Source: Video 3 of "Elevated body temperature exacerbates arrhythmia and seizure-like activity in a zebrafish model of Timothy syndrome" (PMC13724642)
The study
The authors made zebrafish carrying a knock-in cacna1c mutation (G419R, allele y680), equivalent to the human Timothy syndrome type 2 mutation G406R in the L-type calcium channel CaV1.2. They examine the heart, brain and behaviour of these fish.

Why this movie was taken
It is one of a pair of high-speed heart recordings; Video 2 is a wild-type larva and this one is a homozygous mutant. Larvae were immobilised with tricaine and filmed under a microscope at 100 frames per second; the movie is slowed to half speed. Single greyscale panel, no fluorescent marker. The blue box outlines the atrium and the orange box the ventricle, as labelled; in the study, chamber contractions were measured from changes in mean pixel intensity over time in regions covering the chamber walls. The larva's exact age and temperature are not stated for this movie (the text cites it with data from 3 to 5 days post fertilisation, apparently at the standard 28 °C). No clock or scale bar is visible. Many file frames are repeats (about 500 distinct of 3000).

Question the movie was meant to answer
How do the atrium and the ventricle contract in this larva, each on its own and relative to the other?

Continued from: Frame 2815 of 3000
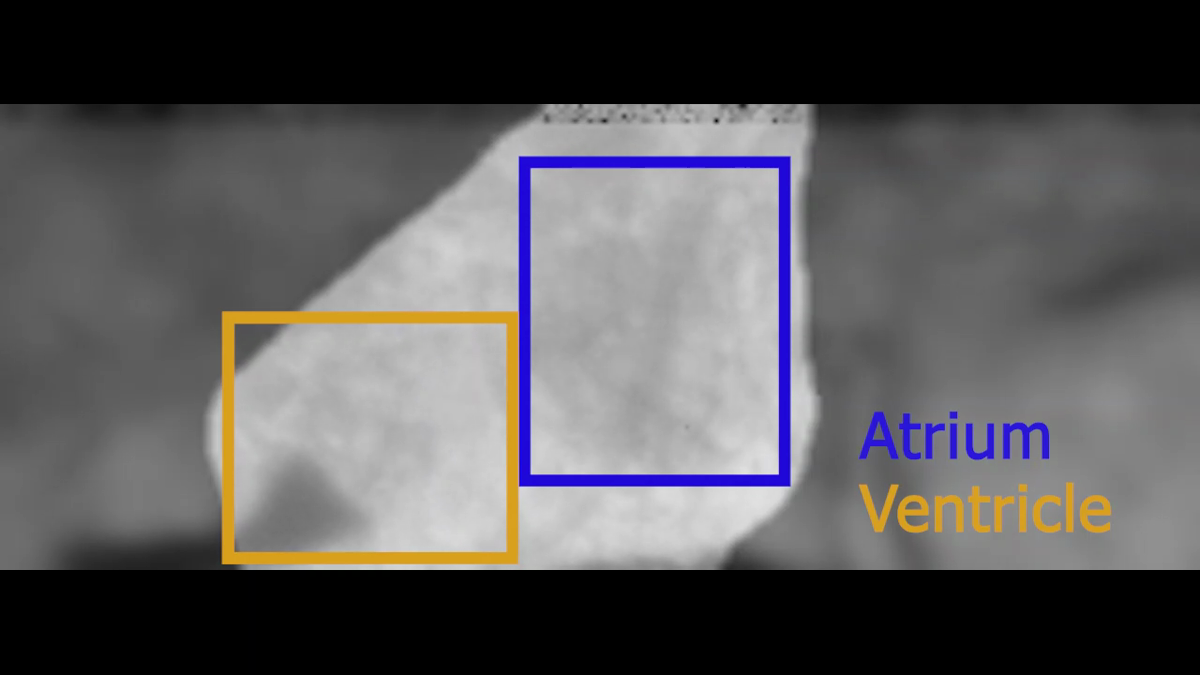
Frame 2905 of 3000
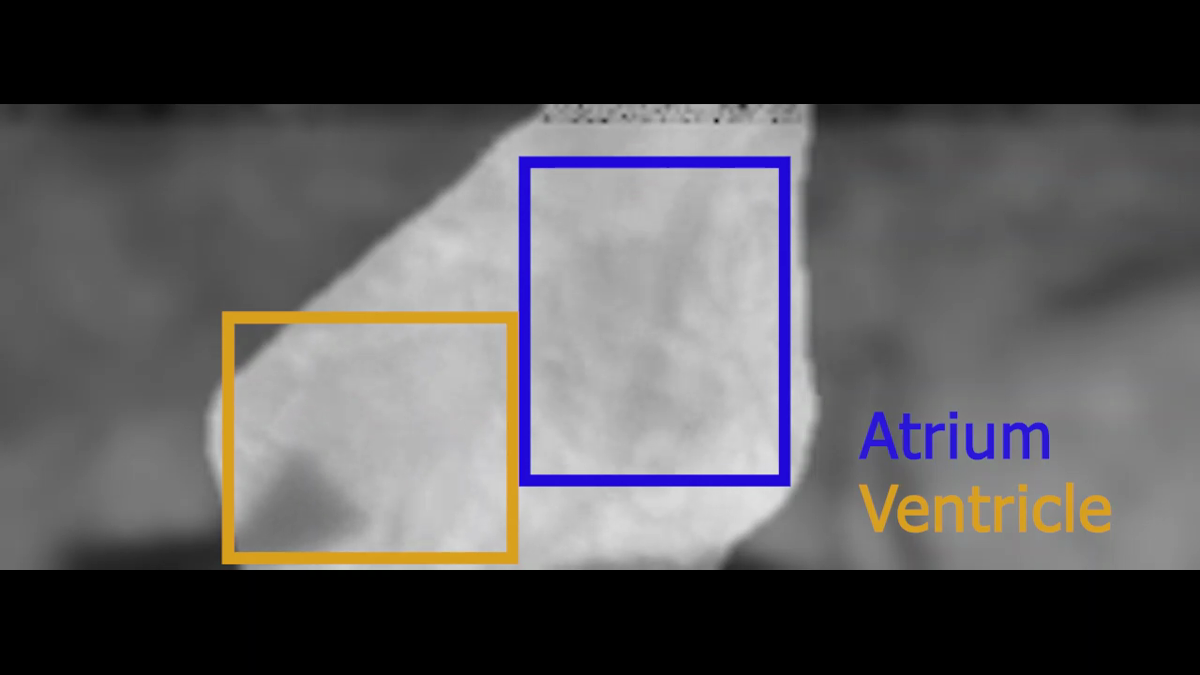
The atrium squeezes twice and the ventricle answers only the first squeeze. The full atrium clears abruptly to an oblique core as the ventricle darkens, most on its atrial side, probably receiving that blood. The ventricle then lightens, probably ejecting, while blood spreads outward from the atrial core. That blood withdraws again, leaving a strip and a patch on the ventricular side. The ventricle is already nearly pale and does not darken again; it is evenly pale once the atrium has refilled.

The second squeeze starts about 34 frames after the strong stroke, closer to it than the midpoint of the cycle, as in earlier cycles. A coupled early atrial beat, or a pacemaker that fires sooner after a conducted beat, could produce this. Either way, a ventricle still refractory from prolonged CaV1.2 calcium entry would explain the missing response.

The patchiness of the full atrium at the very end is probably the start of the next strong stroke, with the ventricle still pale.

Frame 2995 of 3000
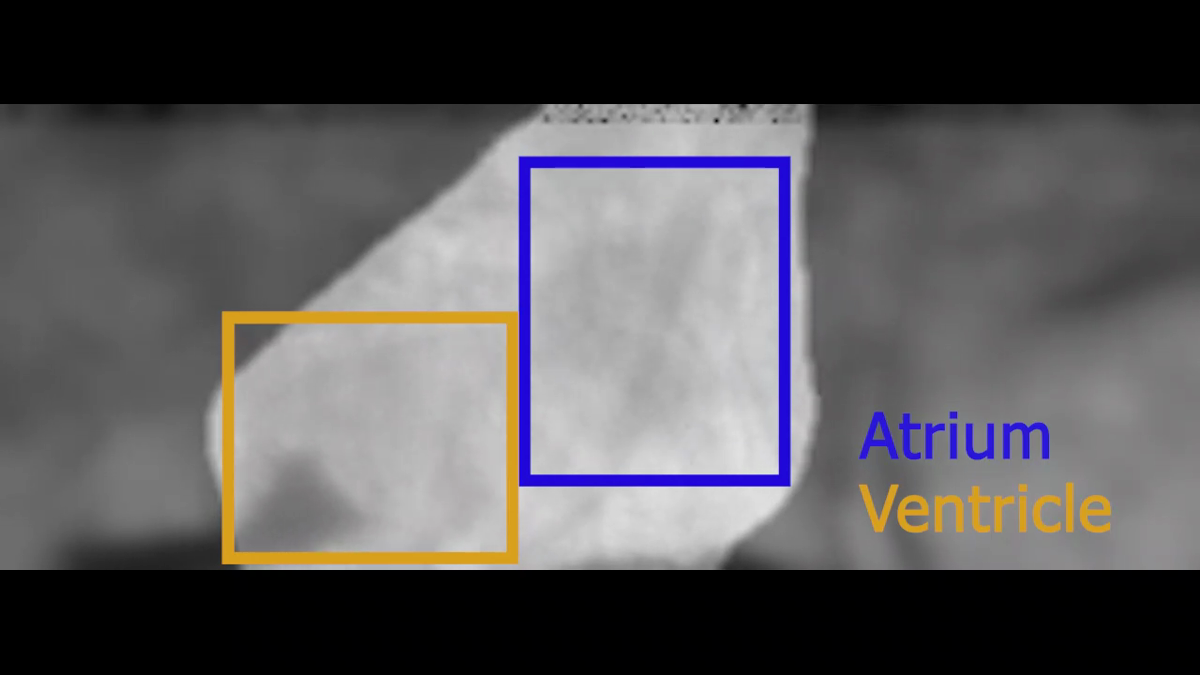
The atrium again beats twice to the ventricle's once. Its strong stroke clears blood to an oblique core as the ventricle darkens, most on its atrial side, probably filling. The core widens while the ventricle lightens, probably ejecting. With the ventricle nearly pale, the atrium pales again, leaving a strip and a patch toward the ventricle. The ventricle does not darken anew, and the atrium refills.

At the end the atrial margins fade in the next strong stroke, and the ventricle is already darkening with it, so this impulse is answered too. Timed from the two strong strokes, about 88 frames apart, the second squeeze falls about two fifths of the way through, as in earlier cycles. That regularity fits fixed 2:1 conduction. The uneven spacing means either that the atrial pacemaker fires sooner after a conducted beat, or that a coupled early beat is blocked. Ventricular refractoriness prolonged by mutant CaV1.2 remains the likeliest cause of the missing response, inferred rather than recorded.

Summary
The atrium collects venous blood and contracts to fill the ventricle, which ejects it. A blood-filled chamber looks darker, so chamber phase is inferred from brightness. Both chambers of this G419R homozygote beat throughout, in one fixed pattern. In all 34 complete cycles the atrium empties strongly while the ventricle darkens (frame 2557), the ventricle then pales, probably ejecting, and the atrium contracts a second time with no ventricular darkening (frames 46, 1531, 1886, 2506 and 2771, for example). The atrium then fills slowly beside a pale ventricle (frame 1843). No second contraction is missing.

One cycle lasts 88 ± 1 file frames. The second atrial contraction starts 35 ± 1 frames after the first and the next strong one 53 ± 1 frames later. The second starts from a partly filled atrium, so its brightness change is about half that of the strong one, yet the chamber gets about four fifths of the way to its emptied level. The ventricle darkens by about 12 grey levels with the first and, after allowing for frame-wide flicker, by almost nothing with the second, apart from a slight darkening next to the canal.

If the file plays at 60 frames per second, half speed gives about 82 ventricular and 164 atrial beats per minute, but the playback rate is my assumption.

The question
The movie answers this well for rhythm. The ventricle beats regularly, once for every two atrial contractions. The wild-type larva of Video 2 beats every 35 frames with one ventricular cycle per atrial contraction in about 85 cycles. If both files play at the same rate, the mutant ventricle runs at about 0.4 times the wild-type rate and its atrium at about 0.8 times.

The leading explanation is 2:1 conduction, with the ventricle kept refractory by prolonged CaV1.2 calcium entry. The unanswered impulse arrives 35 frames after the answered one, an interval at which the wild-type ventricle responds every time. Atrioventricular block is common in patients with the exon 8A G406R mutation (27 of 31) [PMC9745330], and slowing repolarisation by hERG block gives 2:1 block in zebrafish [PMC10531093]. A mechanical pull from the ventricle is unlikely: the ventricle is almost pale before the second contraction, the atrial wall farthest from it pales too, and the wild type shows no such second peak. The movie cannot separate a refractory ventricle from a block in the canal, or exclude a blocked early atrial beat. It is one larva of each genotype.

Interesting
1. The two atrial intervals are unequal, 35 and 53 frames, in every cycle. The shorter one contains the ventricular beat and matches the wild-type beat interval. The pacemaker may fire sooner after a conducted beat, or the second contraction may be a coupled early beat that is blocked. I am confident of the timing, not of the cause. Voltage imaging of both chambers, repeated with contraction uncoupled, would separate these.

2. The ventricle lightens slowly. From near its darkest to nearly pale takes about 18 frames, against about 7 in the wild type. Prolonged calcium entry could lengthen contraction in this way. A larger filling volume or a different view of the chamber could too, so my confidence is moderate to low. Tracking the ventricular wall in more larvae would test it.

3. The pattern holds for 34 cycles without one-to-one beating or a dropped pair. This fits stable functional block better than progressively failing conduction. Slowing the atrium by pacing should restore one-to-one beating if refractoriness is responsible; calcium-channel block could test CaV1.2's role.

4. The atrium refills much faster after the second contraction than after the first. It may push against a contracted ventricle or closed valve and send blood back into the veins. My confidence is low. Tracking labelled red cells at the inflow and canal would show the direction of flow.

